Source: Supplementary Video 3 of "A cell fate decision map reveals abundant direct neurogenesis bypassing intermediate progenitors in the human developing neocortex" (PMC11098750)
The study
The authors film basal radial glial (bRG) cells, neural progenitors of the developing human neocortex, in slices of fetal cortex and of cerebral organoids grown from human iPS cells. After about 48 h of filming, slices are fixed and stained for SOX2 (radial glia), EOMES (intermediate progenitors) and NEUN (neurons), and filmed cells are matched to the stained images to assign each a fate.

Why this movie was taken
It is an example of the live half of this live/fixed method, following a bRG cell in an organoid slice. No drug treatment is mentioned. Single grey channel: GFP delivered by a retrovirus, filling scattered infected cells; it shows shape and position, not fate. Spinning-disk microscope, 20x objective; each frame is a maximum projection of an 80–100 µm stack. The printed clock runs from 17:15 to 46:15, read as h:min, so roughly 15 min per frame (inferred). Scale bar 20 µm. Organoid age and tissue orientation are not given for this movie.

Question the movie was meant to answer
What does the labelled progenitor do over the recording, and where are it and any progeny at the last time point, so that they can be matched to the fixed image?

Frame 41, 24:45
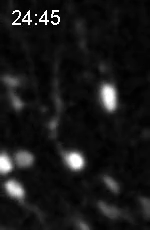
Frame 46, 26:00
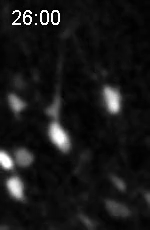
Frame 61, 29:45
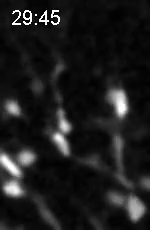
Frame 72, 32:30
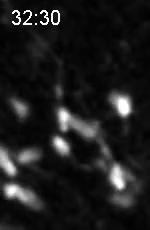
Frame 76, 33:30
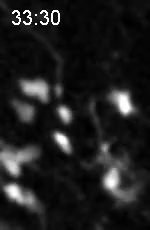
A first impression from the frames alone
The second daughter may inherit a pre-existing opposite process, so the mother's two processes are split between the sisters. Seen: a faint streak lies behind the mother at 26:00, and an isolated dim spot remains there at 26:15 while the mother is round. At 27:15 the lower sister is joined to a process whose swollen end lies at nearly the same place, and the end advances by 29:45. Inference: the spot could be the residual swelling of a trailing process too thin to see in mitosis, so each sister would receive one process rather than one fibre-bearing and one process-free daughter. Growing a 15 µm-scale process with a swollen tip within about 30 min of division is otherwise fast. The notes mention possible incorporation of the streak but not the mitotic spot or this consequence for asymmetry.

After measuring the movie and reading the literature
A spot behind a dividing cell joins one daughter
In one filmed division of a human brain progenitor, a faint structure stays where the mother's rear had been and about half an hour later is continuous, in projection, with a new process of the daughter lacking the long fibre; the film cannot show whether it was the mother's own second process.

The test that would decide this, whether spot and mother are physically joined while she is round, cannot be run on a projected film; and the sequence was not repeated in either of the two other movies clear enough to check (0 of 2; 0 of 5 opened). What follows is one division.

A basal radial glial cell in an organoid slice jumps about 21 µm along its long fibre, rounds up and divides. The first reader saw a dim spot left on the opposite side and suspected a second process, later inherited by the lower sister. The spot is real: it keeps within 2-3 µm of one place from 26:00 to 27:00, about 9-10 SD above background during rounding, with little drift. It comes into view at the mother's rear edge as she leaves. At 27:00-27:15 a bridge to the lower sister appears, and the structure turns into line with that process.

No bridge is detectable while the cell is round. But the same cell's long fibre also falls to background at 26:15-26:45. Near the soma it returns at 27:00, with the rear link, and farther out at 27:15. So a process can be present and unseen. Published work says radial glial fibres thin in mitosis until little but varicosities shows, which a spot on an unseen thread would resemble.

Several measurements go the other way. The mother showed no clear rear process in the hour before she moved, so a tail left during translocation is likelier than an established process. The streak and spot lie roughly across the mother-to-spot line and have faint arms, as another cell's process would; other processes cross there later. The mother's body hid the site beforehand, so something unrelated could have been uncovered. Quick growth is no obstacle: by 26:45 the gap is about 7 µm, and in Supplementary Video 2 a rear process about 20 µm long appears within about 30 min with no prior trace. Neuroepithelial daughters begin regrowth on average 11.5 min after cytokinesis.

The source paper shows this division in Fig. 2c, calls the lower daughter an intermediate progenitor and draws no process on it. It reports bipolar mitotic cells with a minor thin process, scores one inherited process per division and shows regrowth in another cell. I did not find the two-process split in what I read; several figures and older primary papers were not opened.

Verdict: observation confirmed, interpretation undecided. Re-use of some rear structure of the mother is about 40% likely, inheritance of a true second process by the IP daughter about 20%. Even if true, it would not contradict the paper's finding that basal-process inheritance does not predict fate.

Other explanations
(a) New outgrowth by the lower daughter to or past an unrelated object, ~33%. For: the gap at frame 49 is only ~7 µm; in SV2 a rear process ~20 µm long appeared within about 30 min over a previously background-level track (its faint end drops again afterwards and it may include a second cell body); PMC5290330 reports regrowth beginning on average 11.5 min after cytokinesis in fetal neuroepithelial cells. Against: the bridge is present along the whole gap when first seen, weak evidence at 15 min sampling. (b) Another cell's process or debris uncovered or overlaid by projection of an 80-100 µm stack, with later continuity only apparent or by contact, ~25%. For: crossing orientation and arms; the soma covered the site beforehand; dim objects drift near the site in frames 18-30 and many labelled processes cross there after frame 56. Against: it lies at the mother's rear edge and stays aligned with the daughter's process for many frames. (c) Noise, compression or drift, ~2%: about 9-10 SD in three successive frames. a and b can both hold.

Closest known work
Nearest: PMC11098750 (source; passages and Figs 2, 5, ED6 opened): bipolar mitotic bRG with a thin minor process, single-process inheritance and regrowth are reported; the two processes going to different sisters is not, in what I read. PMC5290330 (passages opened): RG basal fibres thin in mitosis until nearly undetectable except for varicosities and are kept, while NE cells retract fibres and both daughters regrow them within tens of minutes. Same: both mechanisms in contention here. Differs: ventricular cells and the basal fibre, not a bRG rear process. PMC6710321 (review passages opened): bRG with both processes and M-phase varicosities, citing Betizeau 2013; nothing on the second process going to the other sister in those passages. PMC7467727 (opened): one search hit, not on this point. Betizeau 2013, Hansen 2010 and LaMonica 2013 were not opened, so prior description is possible. What would be left as new is only the split between sisters, suggested by one unproven case.

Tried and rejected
Searched for a soma-spot bridge with angular ring profiles: none in frames 47-48, but the long fibre fails the same test in 47-49, so the negative decides nothing. Looked for the spot before the mother reached the site: window means 15-20 in frames 15-27, dim diffuse objects but no persistent spot; from about frame 30 the soma contaminates that window. Rejected drift and repeated frames; only the opening frames are duplicates. Rejected the first reader's argument that growth would be too fast: the gap is smaller than stated and fast rear extension is seen in SV2. Dropped the threefold brightening as evidence of refilling, because the later blob includes the bridge. Not run: z-stack continuity, membrane label, larger sample; none is possible with these files.

